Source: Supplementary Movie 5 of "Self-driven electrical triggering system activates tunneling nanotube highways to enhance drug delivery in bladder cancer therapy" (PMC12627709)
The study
The authors make barium titanate nanoparticles carrying a drug or dye and folic acid, and test how they enter and move within and between cultured mouse bladder cancer cells (MB49), with or without ultrasound standing in for bladder pressure.

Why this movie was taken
It is one of three fluorescence recovery after photobleaching (FRAP) recordings: free dye, dye-labelled nanoparticles, and dye-labelled nanoparticles plus ultrasound. This one is the free dye control, without nanoparticles. Live MB49 cells were incubated with free Cy5 (50 µg/mL) for 6 h, washed and imaged by confocal microscopy. Red is Cy5; nuclei were stained with Hoechst 33342 (blue), though blue is not evident in the frames supplied. Single panel. Two circles are numbered 1 and 2: the methods describe a bleached region on one cell and an equal-sized blank control region nearby, so 1 is probably the bleached region and 2 the blank. Bleaching used the 640 nm laser at 100% and was to stop when fluorescence in the region reached 30% of its start. No clock is printed; the frame interval is not stated. The caption gives a 10 µm scale bar, but none is visible in the frames supplied.

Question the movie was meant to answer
How does the Cy5 signal in the marked region change during and after photobleaching when the dye is free rather than attached to nanoparticles?

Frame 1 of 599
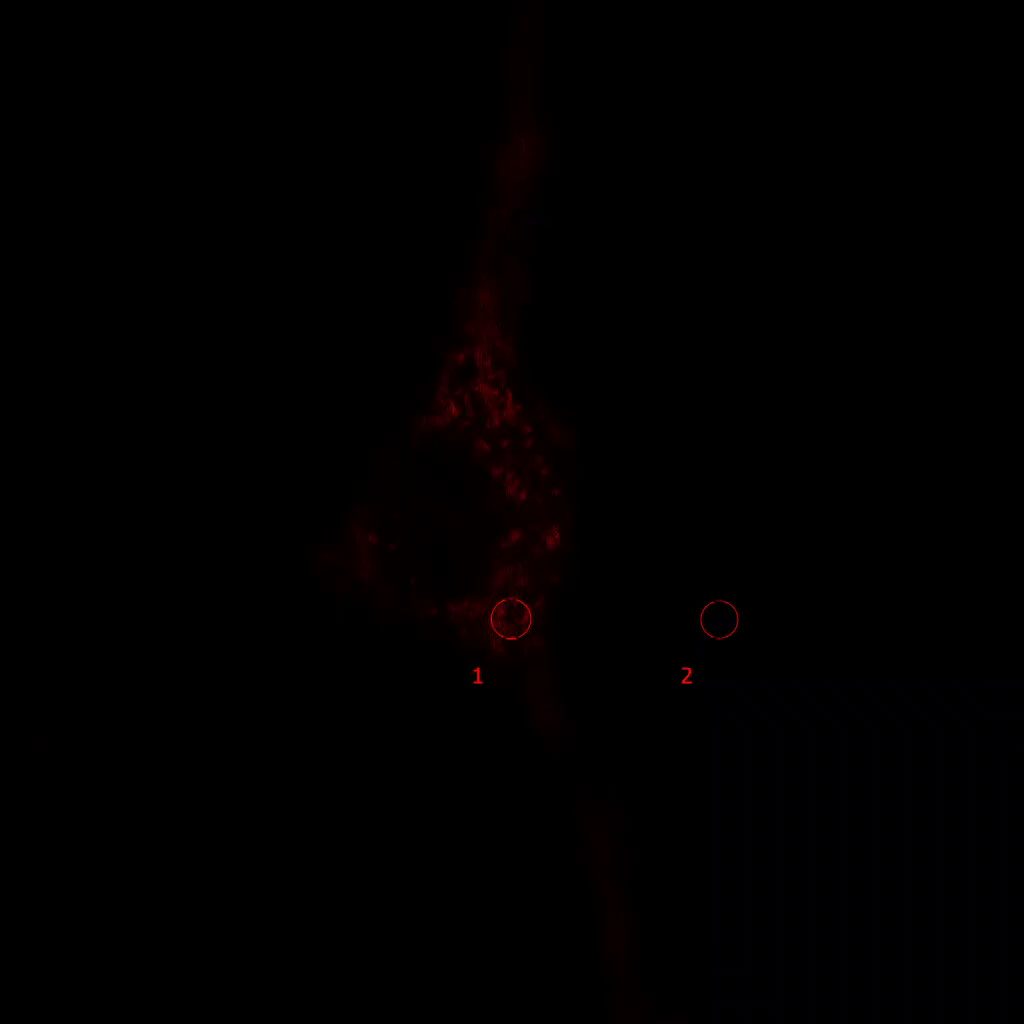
This is a living MB49 bladder cancer cell, spindle-like, with two long thin processes extending from opposite ends of its body. After 6 h with free Cy5, it holds the dye mostly in discrete compartments: spots and short rod-like bodies crowd the cytoplasm around a large dark oval, probably the nucleus, and are densest at the base of one process. Only faint, diffuse signal reaches along the processes.

This pattern argues against dye simply dissolved throughout the cell. The compartments may be endosomes and lysosomes filled by uptake from the medium, or mitochondria, since some positively charged cyanines are drawn in by mitochondrial membrane potential (PMC4303146). No organelle marker separates these options.

The experiment will destroy Cy5 fluorescence in region 1, which lies over granular, dye-bearing cytoplasm near the base of the other process. Bleached dye does not normally regain its fluorescence, so recovery would require unbleached Cy5 to arrive, either by diffusion or inside moving organelles. Dye confined in stationary organelles would return poorly, even without nanoparticles.

Region 1 is almost twice as bright as the cytoplasm just around it, so the cell is in its pre-bleach state here and the marked spot starts with a rich local pool of dye. Region 2 lies outside the cell and shows no evident Cy5, so it can report background but not fading within the cell.

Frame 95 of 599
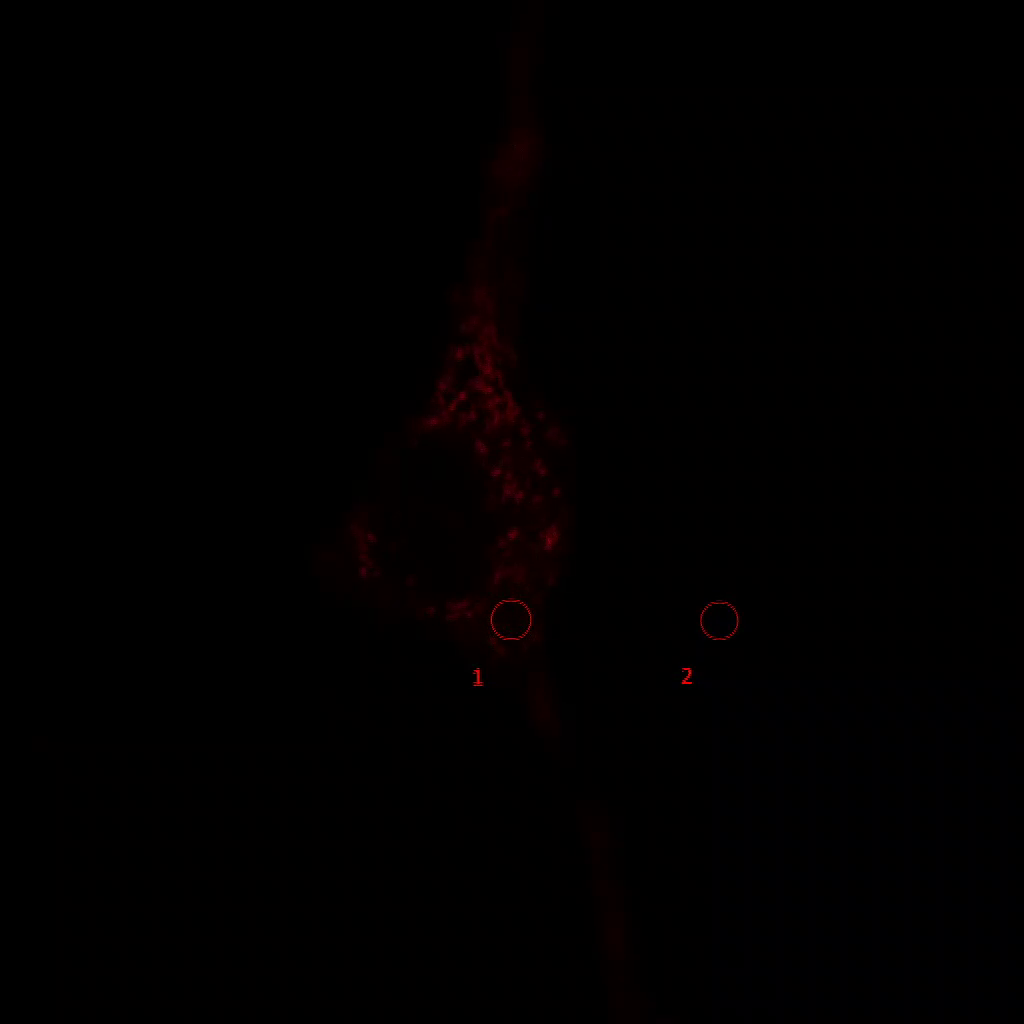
The cell has lost about 70% of the Cy5 signal in region 1 and has not visibly replaced it. The loss begins at frame 5, passes half by frame 8 and levels off by about frame 17, close to the planned 30% of the start; the granular signal there stays dark through frame 95. This confirms region 1 as the bleached site.

The cytoplasm around the patch also loses signal. A rim about one circle radius wide dims by roughly a quarter to a third, first at the edge and then farther out, while more distant cytoplasm holds or gains signal. Some dye may therefore be exchanging slowly with the bleached patch, or the laser may have reached neighbouring cytoplasm; local organelle or focus shifts could contribute. The patch itself gains nothing, so exchange alone does not explain the rim. A small dye dissolved in cytosol would normally even out such a patch within seconds, so much of the Cy5 here is probably bound to or enclosed in organelles, although without a frame interval no rate can be given.

Bright organelles beside the nucleus hold nearly the same positions, with only small shifts, and none visibly enters the patch. Spots at the far side of the nucleus become more distinct, through local movement or a slight focus change. Laser damage that slows local traffic cannot be excluded.

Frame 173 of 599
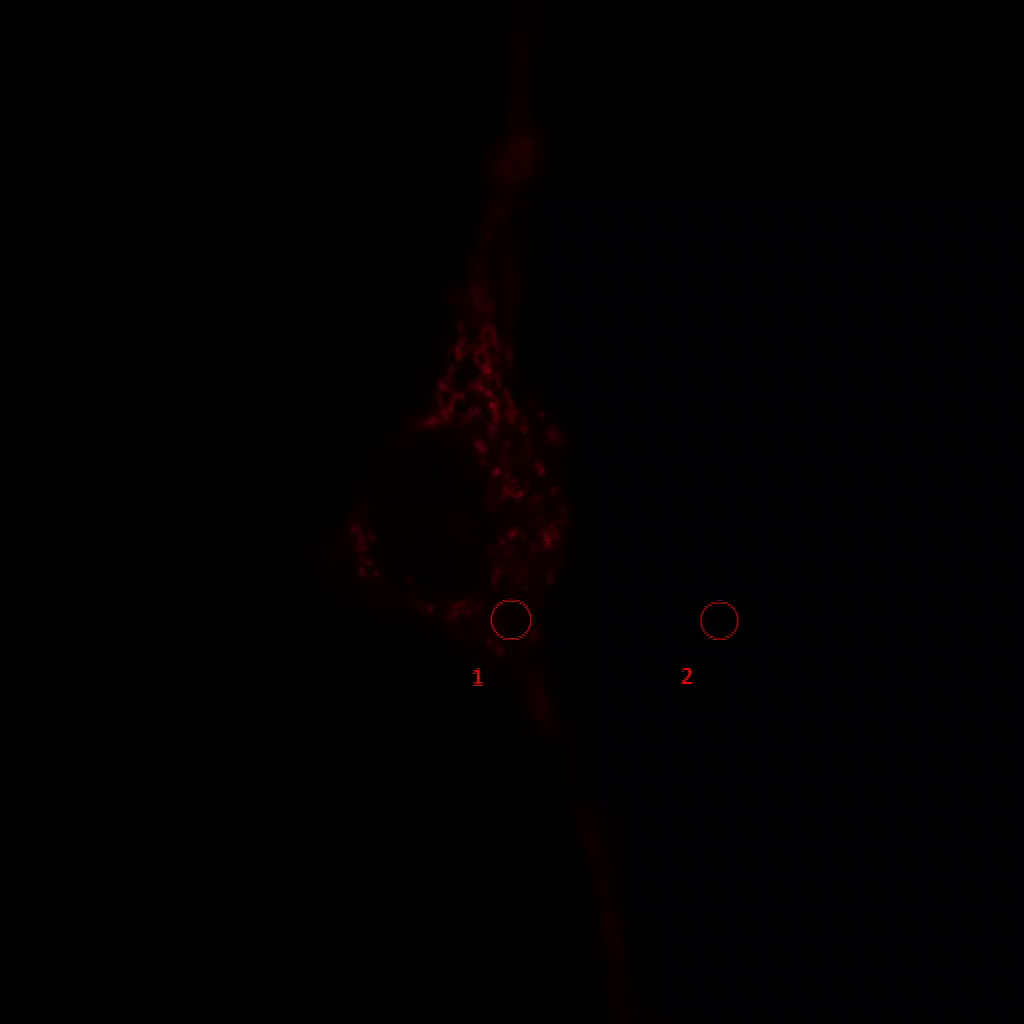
The cell still has not refilled the bleached patch with Cy5: region 1 remains dark through frame 173, while dye-filled organelles just outside it stay visible. The lasting deficit is not explained by a general loss of dye, because the cell keeps a bright pool beside the nucleus. It fits the earlier inference that most Cy5 is held in organelles that exchange little dye with their neighbours.

Those organelles are not frozen. At the base of the process farther from the bleach, separate spots and short rods shift slightly and, by frame 173, look more like connected, branching threads around dark gaps. This leans toward mitochondria, which often form such networks, although crowded endosomes or lysosomes, or a small focus change, could look similar. The movements are local rearrangements, with no visible stream of organelles toward region 1. Local motion alone would probably refill the patch poorly.

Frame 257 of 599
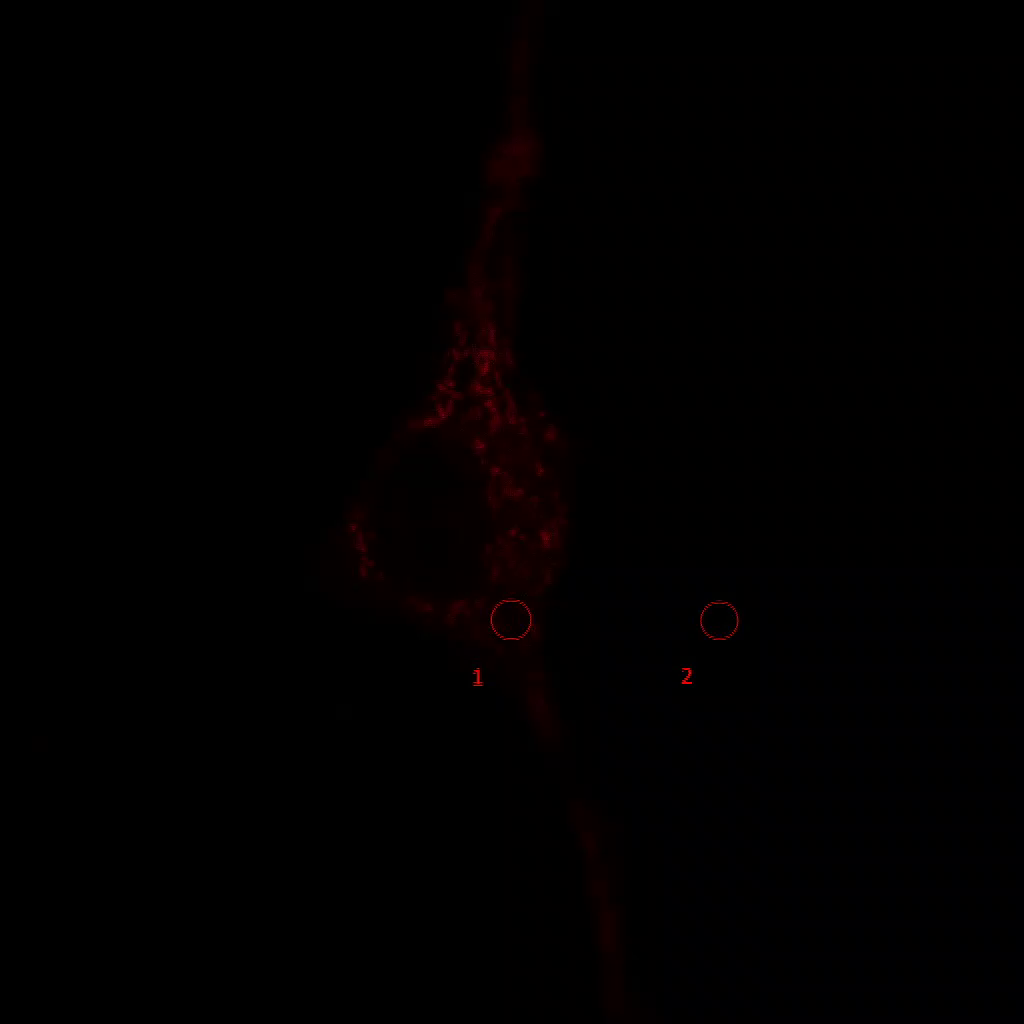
The cell still leaves region 1 dark through frame 257, so Cy5 is not visibly returning to the bleached patch. The nearby organelles beside the nucleus keep nearly the same arrangement, and none can be followed into the patch. This continues to favour dye bound to or held in organelles that stay local, although the bleaching pulse may also have impaired local traffic.

The branching threads at the base of the far process keep their main layout around the same dark gap. That persistence makes a chance overlap of passing vesicles less likely and modestly supports a mitochondrial network, but it does not identify the compartment.

The cell as a whole loses no dye in this interval. Its average Cy5 signal rises by about 7% from frame 173, and both processes brighten, probably because the focal plane now cuts more of the dye-bearing cytoplasm. The softer, slightly dimmer look of some organelles at frame 257 appears in a single frame and matches a periodic refresh of the video compression, so it is not evidence of fading or leakage. Region 2 lies outside the cell, so it could not correct recovery measurements for fading in any case.

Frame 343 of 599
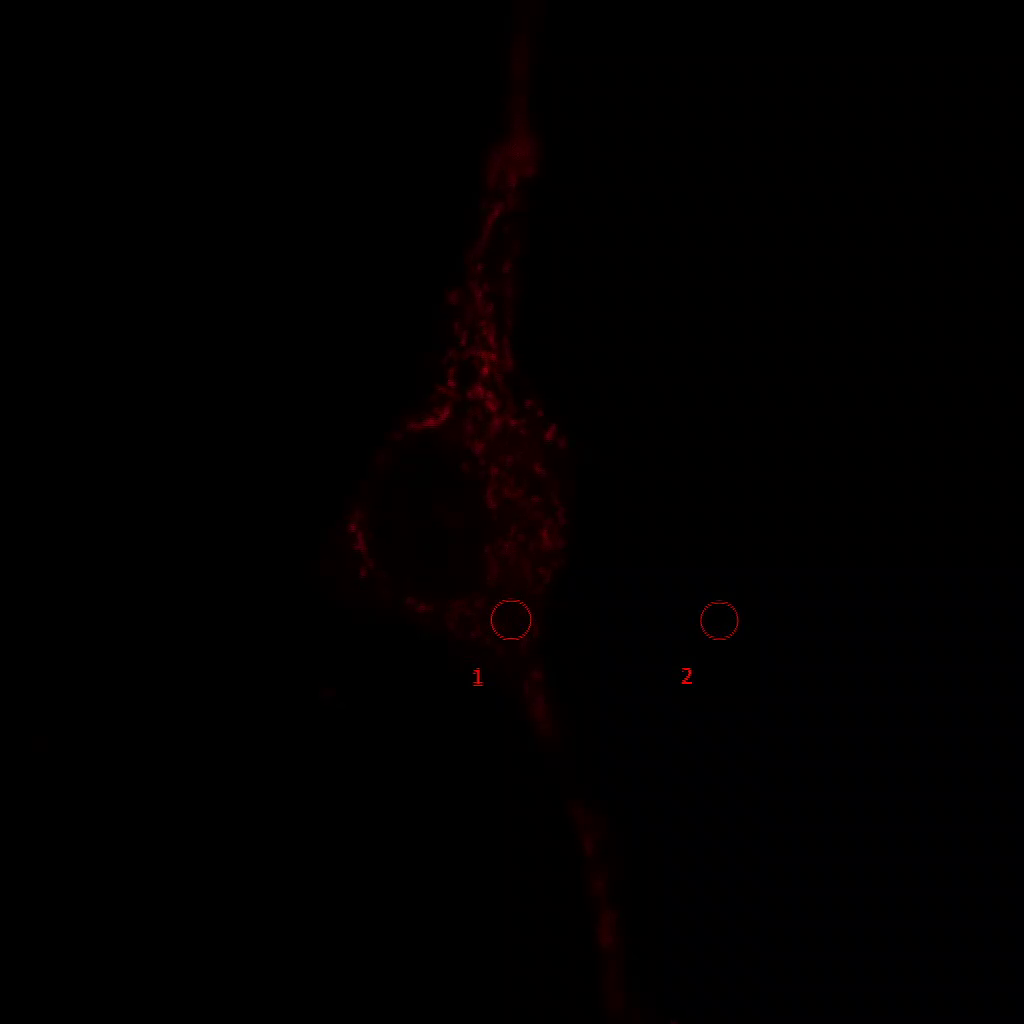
The cell still does not visibly return Cy5 to region 1, which stays dark through frame 343 although dye-bearing cytoplasm and the adjoining process lie close by. Dye that is bound to or held in local organelles remains the best explanation, with laser damage to local traffic still possible.

Elsewhere the cell brightens by about 14%, and both processes gain most, by roughly a quarter to two fifths. Much of the gain comes as a step around frames 264 to 268, when the two processes on opposite sides of the body brighten together while the body barely changes. Transport would hardly supply both ends at once, so a focus shift toward the plane of the processes is more likely. No spot can be followed along them.

At the base of the far process, the threads keep their loop around the same dark gap while individual segments shift and change brightness slightly. Small bodies along the nearby cell edge also become more distinct. This fits tethered organelles, perhaps mitochondria, jostling in place, with the focus shift adding to their sharpness.

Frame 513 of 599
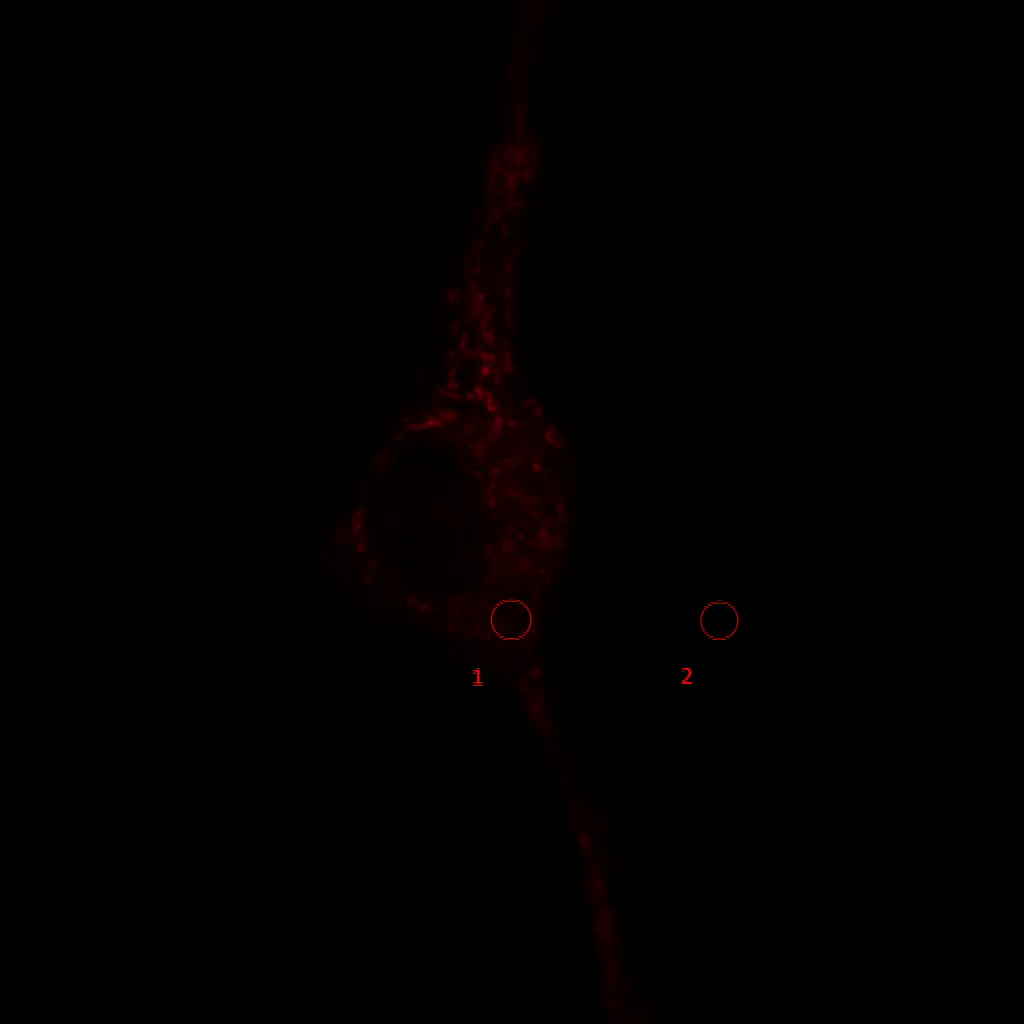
The cell still does not refill region 1 with visible Cy5 structures. The patch gains only a faint haze, from about 29% of its starting signal at frame 343 to about 36% at frame 513, small enough that a focus change or a rise in diffuse signal around it could account for it.

Individual organelles do change shape in place. Near the cell edge beside the nucleus, a short rod bends into a crescent from about frame 385 to 428; by about frame 460 to 513 it appears joined to a neighbouring spot, and the two together form a hook. The thread along the nuclear margin loses its upturned end and straightens by about frame 400. Such bending fits flexible mitochondria, which are known to form loops and rings under stress (PMC12377718), but two touching vesicles could look similar. The loop around the dark gap at the far process persists, and no organelle can be followed toward region 1. Local flexibility therefore does not amount to delivery.

By frame 513 the brightest organelles and both processes are somewhat dimmer, while the diffuse signal between organelles beside the nucleus is slightly stronger. Part of the abrupt dimming at frame 513 is a compression refresh, but the slower trend fits dye spreading out of organelles, or a drift in focus; the movie cannot separate them.

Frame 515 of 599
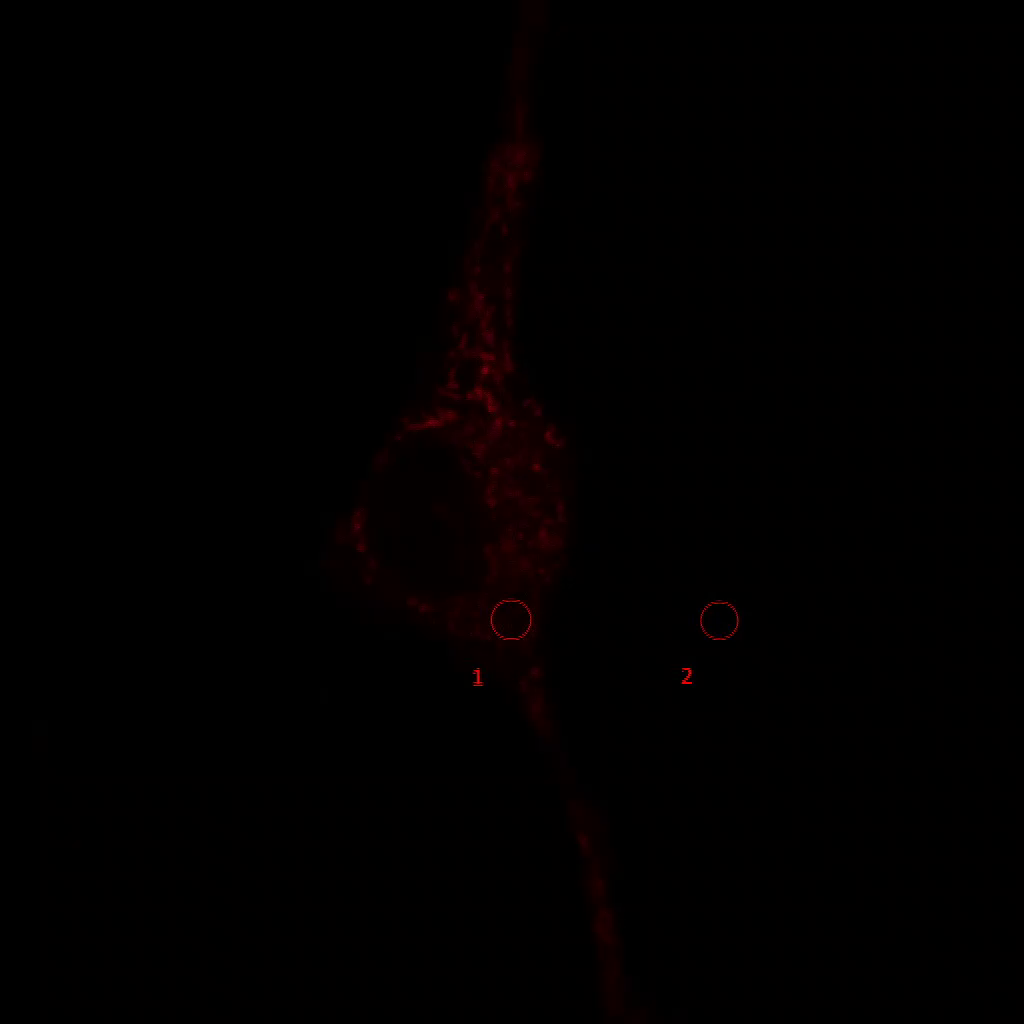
The cell did not visibly change over these two frames. Region 1 stays dark, and the dye-filled compartments keep their places, including the loop around the dark gap, the straight thread along the nuclear margin and the hook-shaped body near the cell edge. Their slight differences in brightness are no larger than frame-to-frame flicker.

This fits tethered organelles jostling slowly in place rather than cargo on a fast directed run, but it is weak evidence, since the compressed video carries detail over from one frame to the next. It adds nothing on whether the compartments are mitochondria or endosomes and lysosomes. The interval is also too short to tell whether dye is leaving the organelles or the focus is drifting.

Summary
This living MB49 cell holds free Cy5 mainly in cytoplasmic organelles around a dark nucleus, with weaker signal along its two processes. Dye leaves or enters a region only by diffusing or by travelling inside moving organelles. Region 1 starts almost twice as bright as its surroundings, loses signal from frame 5 and levels off near 30% of its start by about frame 17. It then stays dim to the last frame, 599. The cytoplasm within about one circle radius also dims by roughly a quarter to a third by frame 95, through slow exchange, stray bleaching, or local movement. Much of the Cy5 is therefore probably bound or enclosed in organelles, though some exchange at the edge is possible.

Those organelles are not frozen. By frame 173, spots and rods at the base of the far process look like branching threads. Near the cell edge, a short rod bends into a crescent by frame 428 and appears joined to a neighbouring spot as a hook by frame 513. None can be followed into region 1. Overall cell signal rises by roughly 40% to about frame 425 and then falls slightly, probably mostly through focus; abrupt softening at frames 257 and 513 is a compression refresh. The frame interval is unknown, so none of these changes has a rate.

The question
In this cell, free Cy5 signal in region 1 drops sharply and hardly recovers. It falls to about 28% of its start, is about 26% at frame 95, and reaches only about 36% by frames 513 to 599, while the rest of the cell also brightens. These are display intensities, without background or fading correction, so the fractions are approximate; the drop is consistent with the 30% bleaching target. Measured the same way, the companion cells with dye-labelled nanoparticles (Supplementary Movies 6 and 7) also fall to about 30% but climb back to roughly 80% and 100%, so a large recovery would have been seen here. Region 2 lies outside the cell, so it reports background but not fading. Laser damage could also hinder refilling. The bleached spots sit in different places in single, differently shaped cells, so the comparison alone does not show that nanoparticles cause the difference in mobility.

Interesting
First, the Cy5-filled threads form a branching network that keeps its loop around a dark gap from frame 173 to the end. Related cationic cyanines collect in mitochondria according to membrane potential (PMC4303146), so free dye may enter mitochondria rather than endosomes, which would make it an imperfect control for nanoparticle uptake. Confidence is low to moderate. Co-imaging with mitochondrial and LAMP1 markers, and loading Cy5 with and without FCCP, would test this.

Second, a rod near the cell edge bends from about frame 385 and comes to form a hook with a neighbouring spot. Mitochondria can form loops and rings under stress (PMC12377718), perhaps here from light exposure, but two touching vesicles are possible. Late in the movie the brightest organelles also dim while the diffuse signal beside the nucleus strengthens slightly, as if dye were leaking out, though focus could do the same. Confidence is low. Matched unbleached cells, lower laser doses and a mitochondrial marker would help.

Third, Cy5 along both processes changes from faint and diffuse at frame 1 to clearer and partly spotted by about frame 400, then dims slightly. Both processes step up together around frames 264 to 268, which favours a focus shift over outward transport. Confidence is low to moderate. Z-stacks with organelle tracking, with and without nocodazole, would separate these.

